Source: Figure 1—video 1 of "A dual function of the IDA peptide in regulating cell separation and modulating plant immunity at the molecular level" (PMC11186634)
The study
IDA is a small secreted peptide that acts through the receptor kinases HAESA (HAE) and HAESA-like 2 (HSL2) in floral organ abscission and lateral root emergence. The authors apply a synthetic 12-amino-acid form (mIDA) to Arabidopsis thaliana and examine signalling and defence-related responses.

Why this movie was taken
It is part of the calcium imaging in roots. A 10-day-old wild-type (Col-0) root tip expresses R-GECO1, a fluorescent calcium sensor in the cytosol (brighter when calcium rises). Confocal imaging, 20x objective, one frame every 5 s. Signal is given as normalised fluorescence (ΔF/F) in a false-colour table ("Royal"); no colour bar is visible in the frames supplied. Single panel. The printed clock (hh:mm:ss) runs from 00:00:00 to 00:14:55. The label reads "Hoaglands" (apparently the medium before treatment) in the first frame and "IDA 1 µM" in the last; the matching figure marks peptide addition at 5 min. No scale bar is visible in the frames supplied. One of 10 roots.

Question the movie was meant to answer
Does cytosolic calcium in the root tip change after mIDA is added and, if so, when and where?

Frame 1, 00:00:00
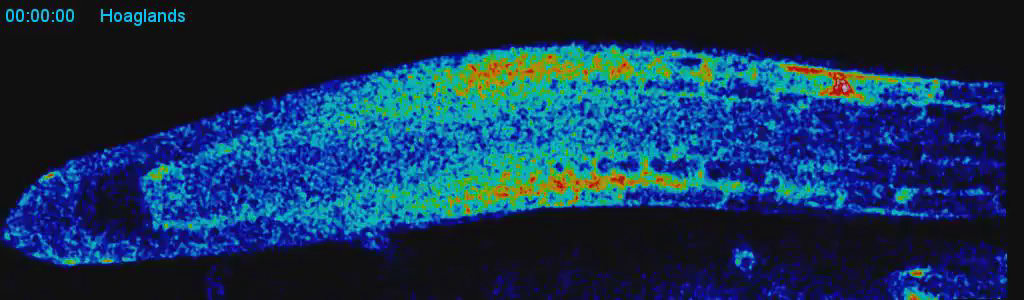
This growing root tip keeps resting cytosolic calcium very low, generally near 100 nM in plant cells, by pumping it out to the cell wall and into the vacuole and ER. Opening channels can therefore raise it within seconds. The cap covers the apex, followed by the meristem of small, cytoplasm-rich cells, then the elongation zone and older cells. In the close-up, these older cells hold R-GECO1 in thin strips around dim interiors, as expected for a large vacuole pressing the cytosol against the wall; the rounded spot is probably a nucleus with surrounding cytoplasm.

The experiment asks whether mIDA, presumably sensed by HAE and HSL2 at the plasma membrane, opens a calcium route, and in which cells.

The root is still in Hoagland's medium, so this is its pre-peptide state, and it is not uniform. R-GECO1 reads highest in the outer tissues flanking the region where meristem probably gives way to elongation, and in one outer cell farther shootward, perhaps caught in a spontaneous calcium transient. The cap, much of the meristem and the oldest cells read low. Calcium may differ between these zones, but sensor level, cytoplasm thickness and normalisation could contribute, so one frame cannot separate a resting pattern from ongoing activity.

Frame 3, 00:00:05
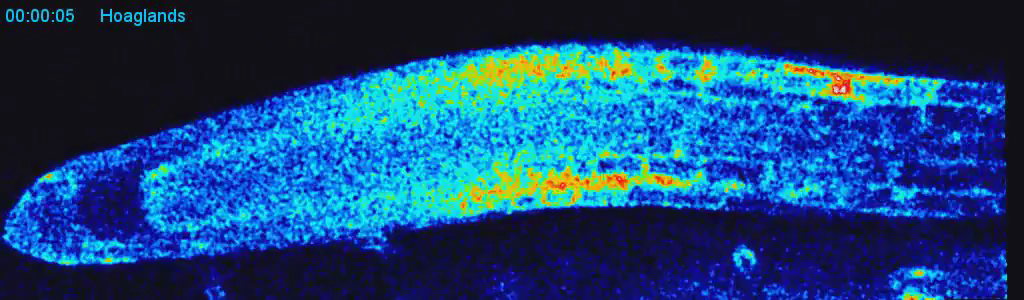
The root holds its resting calcium pattern over these 5 s, still in Hoagland's medium. R-GECO1 stays highest in the same outer tissues flanking the probable meristem-elongation transition, and the inner cap just ahead of the meristem stays low. The bright outer cell farther shootward also remains high, so if it is in a calcium transient, that transient outlasts one frame interval. Persistent high calcium or locally abundant sensor would fit equally well.

The cap, meristem and older cells all read higher than in the first frame, but the empty medium outside the root steps up with them. That is a display difference of the opening frame, not calcium, and no cell or front stands out as a source. Because no peptide has been added, nothing here can be a response to mIDA; it begins to define the baseline that any later response must exceed.

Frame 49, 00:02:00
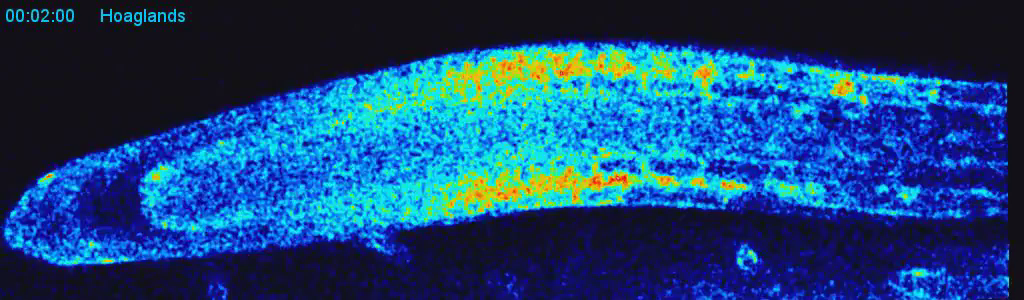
The outer cell shootward of the elongation zone appears to be coming down from a calcium transient that began before the movie. R-GECO1 stays very high there until about 25 s, drops clearly by 40 s, then declines more slowly. By 2 min, the strip along its edge has nearly returned to the level of its neighbours, leaving a moderate spot where cytoplasm is probably thicker, perhaps around the nucleus. This makes locally abundant sensor a poor explanation for the initial peak, although a small focus shift could contribute. Calcium pumps and exchangers in the plasma membrane, ER and vacuole membrane probably clear the ion. No rise spreads into adjacent cells, so the event looks local.

The outer tissues around the meristem-elongation transition keep their high signal, with only patchy flicker, and the inner cap remains low. That zonal pattern is therefore a stable baseline, though calcium and sensor abundance remain inseparable. With no peptide yet, the isolated transient shows that such activity can occur without added mIDA.

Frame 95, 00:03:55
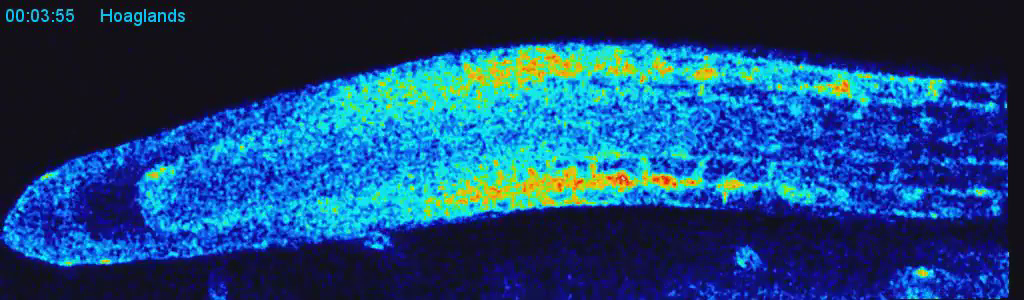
The root continues its resting calcium pattern in Hoagland's medium, with no coordinated or spreading rise in these two minutes. R-GECO1 remains highest in the outer tissues flanking the probable meristem-elongation transition and low in the inner cap. The edges of the high zones shift patchily toward the meristem, but without an advancing front, so this is probably within baseline flicker.

The outer cell that had the early transient rises again, weakly. Between about 2:45 and 3:30 its outer edge, compact spot and shootward end wall brighten together while its neighbours stay level, then they ease. A rise across the whole cell suggests a second, much smaller spontaneous transient. The spot stays the brightest part throughout, as thicker cytoplasm around a nucleus would.

In the older vacuolated cells, a small patch in one thin cytosolic strip brightens, fades and brightens again in place. Cytoplasm shifting through the focal plane, a small local calcium fluctuation or noise could each explain this. A response to mIDA should be larger, more sustained or more coordinated between cells than this.

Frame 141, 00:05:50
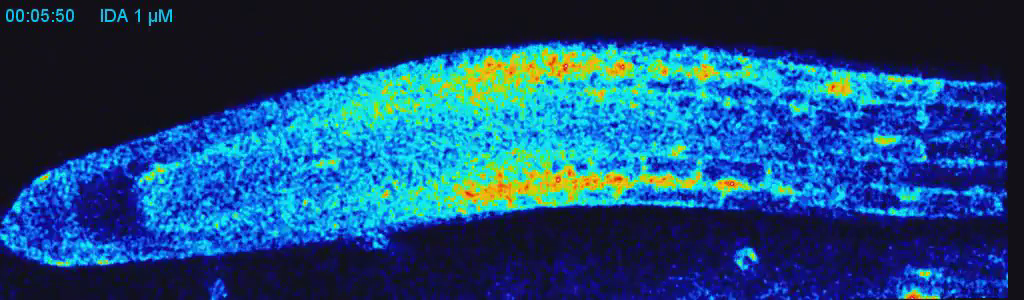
The root gives a small, brief calcium rise just after mIDA is added, and it has passed by 5:50. R-GECO1 is near baseline at 5:00, then strengthens from 5:10 to 5:40 in the outer transition tissues, the elongation zone and the older cells, by roughly 10 to 15% of its displayed level. The inner meristem and cap change least.

Tissues far apart rise within about 10 s of each other, with no front. That fits a response to the addition itself: in other work, liquid added to Arabidopsis root tips evokes a rapid, single-peaked touch response (PMC7570281). Peptide could contribute, and without a mock addition the two cannot be separated here.

Single inner cells also flash. Two compact spots farther shootward strengthen by 5:30. At 5:45 an inner transition cell brightens briefly, and an older vacuolated cell lights up at a compact spot and along its walls together, leaving mainly the spot at 5:50. A rise across the whole cell suggests a short calcium transient. No larger, sustained response has begun.

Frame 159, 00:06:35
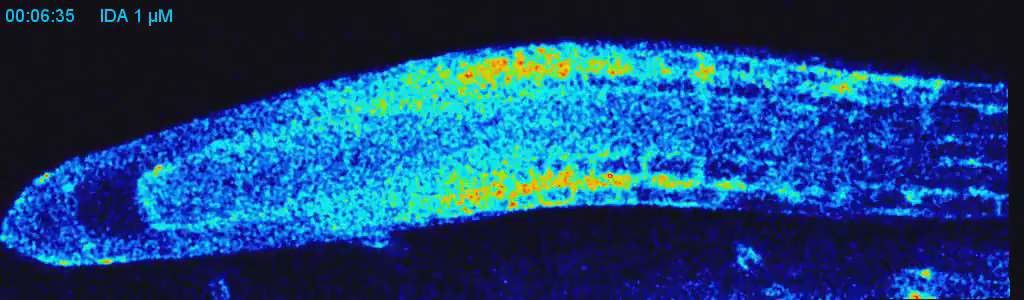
About 95 s after mIDA was added, the root still shows no large coordinated calcium response. In the outer tissues around the meristem-elongation transition, R-GECO1 keeps easing after the small rise that followed the addition, dropping slightly below its pre-peptide level on one flank by 6:20 and recovering only in patches. The rise was therefore a brief pulse, not the start of something sustained. The meristem and inner cap show no sustained rise, and no front forms.

The strong signal in the older inner cell was brief too: its compact spot drops sharply within 5 s, is nearly gone by 6:05 and does not return, and its neighbours do not follow. That is much faster than the outer cell's decline before treatment. A very short calcium transient cleared by pumps fits best, since the cell's walls had brightened with the spot. A nearby compact spot persists throughout, as a nucleus with surrounding cytoplasm would.

If a response to the peptide itself is coming, its lag exceeds a minute and a half, perhaps because of peptide diffusion or slow steps between receptor and channel.

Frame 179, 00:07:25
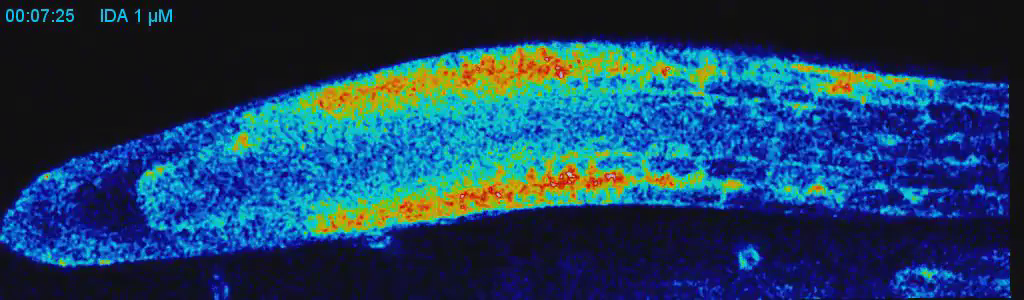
A coordinated calcium rise now begins in the root's outer tissues, about two minutes after mIDA was added. R-GECO1 starts to strengthen by 7:00, climbs faster from 7:05 and keeps rising to 7:25. The high zones extend rootward along the flanks of the meristem on both sides almost together, far beyond baseline flicker. Between 7:15 and 7:25 their leading edges hardly move while the signal behind them intensifies, so neighbouring cells may be responding in parallel as much as relaying a wave.

The inner meristem and cap do not join in. Peptide reaching outer cells first could explain the dim interior, but the cap is exposed too, suggesting that cells differ in receptors, channels or sensor level. The lag argues against an immediate touch response to the addition. HAE/HSL2 signalling probably opens plasma-membrane calcium channels, though this movie cannot show the route.

A separate patch appears nearer the tip at 7:25, and the outer cell with the early transient brightens again; both could be local events.

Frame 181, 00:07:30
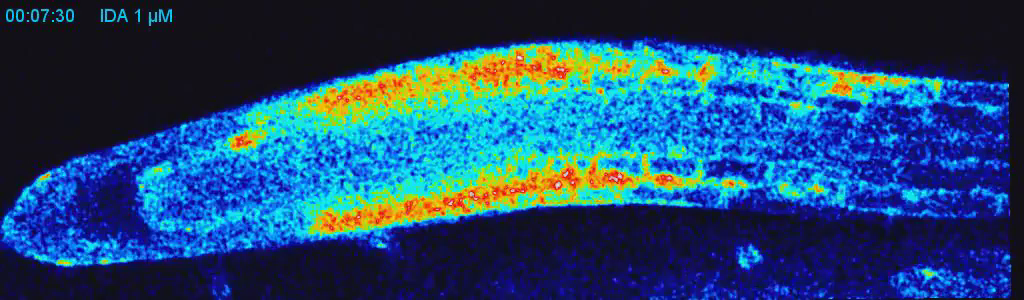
The calcium response is gaining a second focus in the meristem, ahead of the main responding zone. The patch first noted at 7:25 has become larger and stronger within 5 s, with R-GECO1 near the top of its range at its core. Its size suggests a few small meristem cells rather than one. It lies beneath a low outer layer, probably lateral root cap, so the responding cells are likely young epidermis or cortex.

Because it strengthened in place, with weaker signal between it and the main zone, these cells probably started their own influx. That favours parallel responses to mIDA over a single wave moving rootward, although out-of-plane spread remains possible. The opposite flank has no matching focus, and its edge stays sharp and almost still.

The outer tissues behind both edges strengthen. The inner meristem stays at its earlier level; it looks brighter than at 7:25 only because dim signal in that frame reads low everywhere. The inner cap stays low. The older outer cell, still high, does not clearly intensify further.

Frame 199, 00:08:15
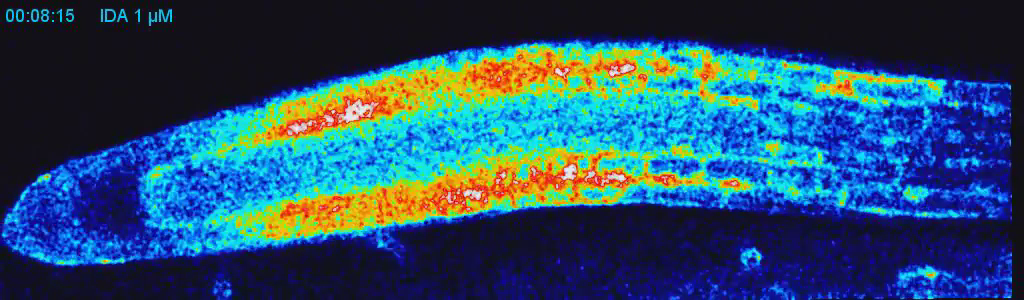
The mIDA response is now filling in across the outer meristem, with cells peaking at different times. On one flank, the separate focus strengthens through about 7:50, then falls by 8:00 to a moderate level as the main zone joins it. A second peak appears shootward of it by 7:45 and enlarges to 8:15. Calcium removal has probably begun to outpace influx in the first cells while others are still rising.

On the other flank, the previously still edge advances rootward from about 7:45, by roughly half a root width. That fits relay between cells or a graded delay in their response. Either is far slower than salt-triggered calcium waves described in Arabidopsis roots, which travel at hundreds of micrometres per second.

Shootward, R-GECO1 rises modestly along some deeper files and cytosolic strips, and the oldest zone shows a small increase around a probable nucleus. The cap remains excluded and the inner meristem rises only slightly, so the response is still concentrated in the outer tissues.

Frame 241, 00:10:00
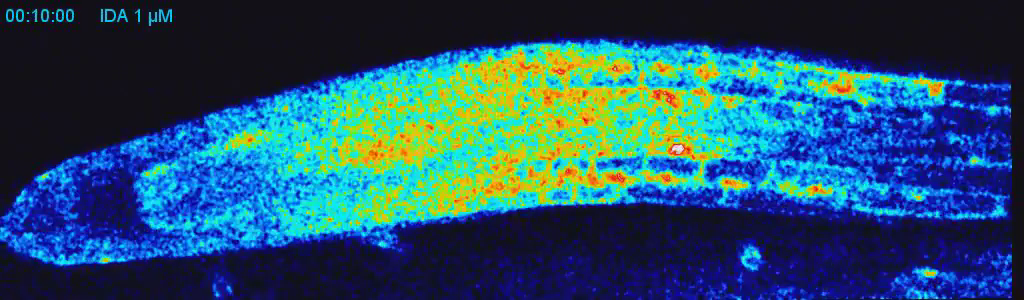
The calcium response has moved inward: inner cells rise as the outer meristem recovers. On the flank whose edge was advancing, R-GECO1 reaches almost to the meristem tip by 8:50, then falls there by 9:05. The opposite flank declines broadly from about 8:30, but a narrow file there reaches the meristem tip between 8:45 and 9:15. Pumps and exchangers are probably outpacing influx, giving transients rather than a sustained rise.

The early focus in the outer meristem fires a second time at the same place, from about 9:10 to 10:00. These few cells therefore recovered and reopened a calcium route while most of their neighbours were declining.

Inner files strengthen clearly by 9:25, in elongated patches in the meristem and then farther shootward by 9:40. By 10:00 the rise spans the root's width from the shootward meristem into the transition region. The earlier dim interior was therefore a delay, not missing sensor. Slow mIDA diffusion through the walls or relay from outer cells could cause it; patches in separate files do not suggest one smooth inward front.

The cap and most tipward inner meristem remain low.

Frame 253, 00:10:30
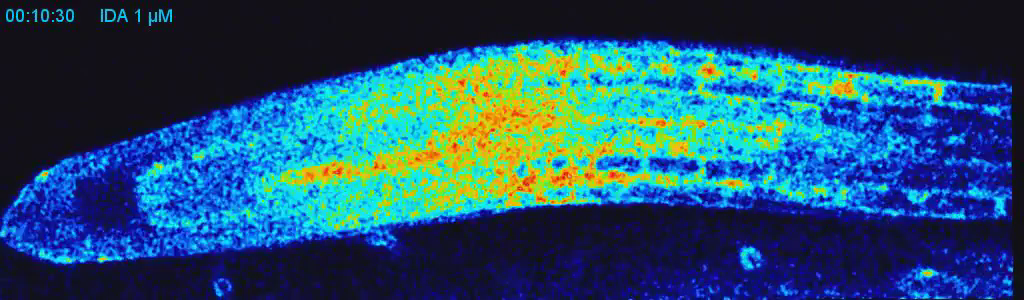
The calcium rise is now concentrating along inner cell files, while the outer meristem keeps recovering. The inner patch present at 10:00 becomes a continuous streak running with the root axis, strongest at about 10:15. R-GECO1 then reaches farther tipward along the same line, weakly at 10:15 and clearly from 10:20. By 10:30 the original core has eased while the newer tipward part is strong, so successive cells are peaking in turn.

That order fits relay along a file, perhaps through plasmodesmata in the end walls, but a graded delay in the same cells would look alike. Peptide soaking evenly inward would not by itself favour so narrow a streak. These are probably inner ground tissue or young vascular cells.

The inner rise also spreads the other way. Shootward, R-GECO1 climbs clearly above baseline along inner files of the elongation zone, by up to about 70% of its displayed resting level, and is still high there at 10:30. The intense spot in one of these files fades by 10:30. The oldest cells show only a brief local flash, and the inner cap stays low.

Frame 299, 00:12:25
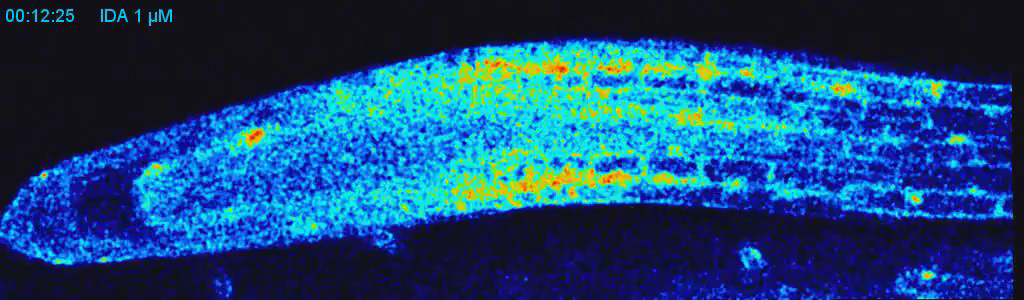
The calcium response leaves the meristem and passes shootward before fading, although the label still reads 1 µM mIDA. The streak along the inner meristem files is gone by 10:50, and the inner meristem is back near its pre-peptide level by 11:45. Inner files of the elongation zone lag behind: R-GECO1 peaks near the transition around 10:00 to 10:25, and in older cells farther shootward at about 11:00. These files stay above their pre-peptide level, in flickering strips, to 12:25. That order fits relay along the files, but slower activation of older cells would look the same.

By 11:45 R-GECO1 is again highest in the outer tissues flanking the meristem-elongation transition. Cells are probably closing their channels while pumps and exchangers restore low calcium. Receptor desensitisation or internalisation could explain this with peptide still present, but neither is visible.

From 12:15 the early focus in the outer meristem fires a third time, in the same few cells, without its neighbours. Two local spots strengthen in the oldest cells, perhaps transients or cytoplasm moving through focus. The inner cap remains low.

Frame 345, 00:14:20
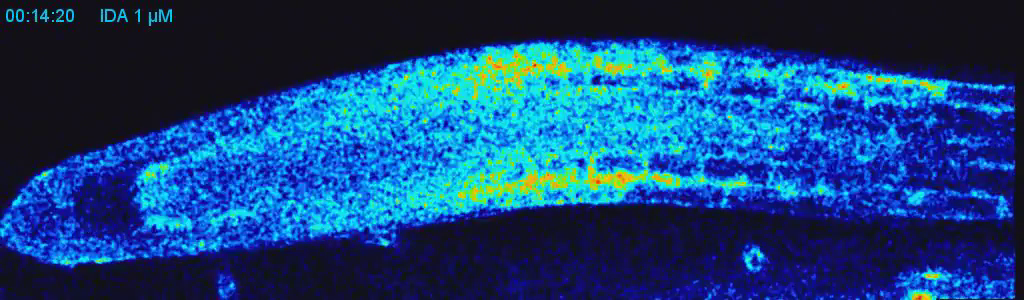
The root stays mostly recovered under mIDA: coordinated calcium influx does not restart, and what remains is local activity. The focus in the outer meristem lengthens along its cell file by 12:45, weakens from 13:00 and is gone by about 13:15. This was its third firing at one place, after those at 7:25 and 9:10. The site was quiet before the peptide, so these few cells seem to fire repeatedly after treatment while their neighbours respond once.

Elsewhere single cells rise and recover. An outer cell of the elongation zone brightens at 12:45 to 13:10. In an older vacuolated cell, R-GECO1 strengthens around the probable nucleus, along the wall and at the far end wall together at 13:00, then falls by 13:40, which suggests a rise across the whole cell. An outer strip brightens from 14:00 and extends shootward by 14:20, near the early transient. Such isolated events preceded the peptide too, so mIDA need not cause them.

Inner files from the transition into elongation remain slightly above their pre-peptide level, as if clearing calcium slowly. The inner cap stays low.

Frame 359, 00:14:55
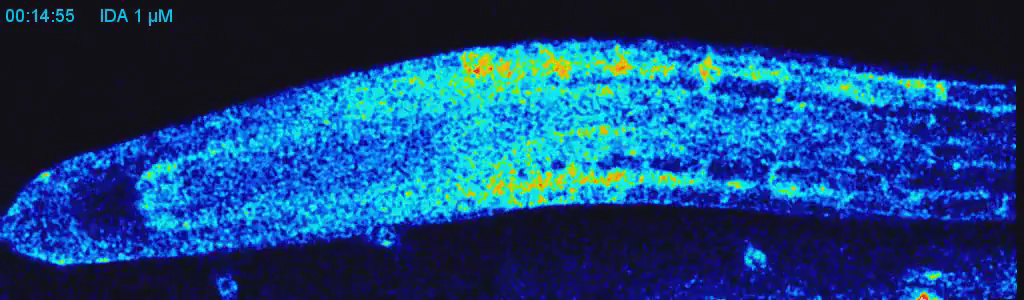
The root ends the movie largely recovered, with mIDA still listed and no second coordinated calcium rise. R-GECO1 stays highest in the outer tissues flanking the meristem-elongation transition, though slightly below the pre-peptide level, while the inner cap and inner meristem remain low. Inner files from the transition into elongation still read about 10% above it, so recovery there is probably incomplete, though a small focus change could contribute. One of them strengthens at 14:50 to 14:55, too late to tell a new transient from flicker. The shootward outer strip that brightened at 14:00 holds until about 14:35, then eases, leaving its end wall brightest, as a cleared local transient would. The oldest cells only flicker in place.

Overall, a small pulse followed the addition within seconds. The main rise began about two minutes after peptide addition, first in the outer meristem and transition, then in inner files, and largely recovered within about five minutes. That timing supports a peptide response, but without a mock treatment or receptor mutant here, this movie cannot establish that mIDA caused it or that HAE and HSL2 carried it.

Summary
Root cells keep cytosolic calcium low with pumps and exchangers, so channel opening can raise it quickly. mIDA, presumably sensed by HAE and HSL2, probably opens such channels.

In Hoagland's medium, R-GECO1 was steadily highest in outer tissues around the meristem-elongation transition, though sensor abundance may contribute. One older outer cell had a local transient that declined by 2:00, and a weaker one near 3:00.

The label changes at 5:00. From 5:10 to 5:40 a small rise appeared almost at once across the transition, elongation zone and older cells, then vanished; it was probably a touch response to the addition. From 7:00 to 7:25 a much larger rise extended rootward along the outer meristem on both flanks. A separate focus arose ahead of it by 7:30, and the other flank's edge advanced almost to the meristem tip by 8:50.

As outer cells recovered, inner files rose from about 9:25, and a streak extended tipward by 10:30. The streak was gone by 10:50, while inner elongation files peaked later, at about 11:00 in older cells. The meristem was near its resting pattern by 11:45. The focus fired again at 9:10 and 12:15.

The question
Yes: cytosolic calcium rises after mIDA. The main response begins about two minutes after the stated addition time. It starts in the outer meristem and transition tissues (7:00 to 7:30), moves to inner meristem files (9:25 to 10:30), then shootward along inner elongation files (to about 11:00), and largely recovers by 11:45, with inner elongation files slower. The cap takes no visible part.

The movie answers when and where clearly for this root. Compare 3:55 (baseline), 5:25 (early pulse), 7:30 (outer rise), 10:30 (inner rise) and 14:55 (recovery). Cause is answered only partly: the main rise far exceeds the baseline and the early pulse, but there is no mock addition or receptor mutant here. The study's flg22 root also responds outside first, then inside, after a lag of minutes, so that order is not unique to mIDA. ΔF/F without a scale also prevents concentration estimates.

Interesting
1. Inner cells respond about two minutes after outer cells, then a narrow streak extends tipward while inner elongation files rise shootward. This could be delayed peptide entry, relay through plasmodesmata, or graded sensitivity. The order is clear; the mechanism is uncertain. Test with fluorescent mIDA, induced plasmodesmal closure, and HAE/HSL2 restored only in outer or inner tissues of the double mutant.

2. The cap stays dim under mIDA, yet in the study's extracellular ATP control, on what looks like the same root, the cap brightens transiently and the response sweeps shootward from the tip. Missing sensor is therefore an unlikely reason for the silence; missing receptors or channels are better guesses. Test with HAE/HSL2 reporters and with the receptors expressed in the cap.

3. Most cells respond once, but a few outer meristem cells fire three times (7:25, 9:10 and 12:15) at a site quiet before treatment. Lasting receptor activity, stronger calcium feedback or chance could explain this. The repetition is clear; its cause is a guess. Test with longer recordings, mock additions, and washout or a second dose of peptide.

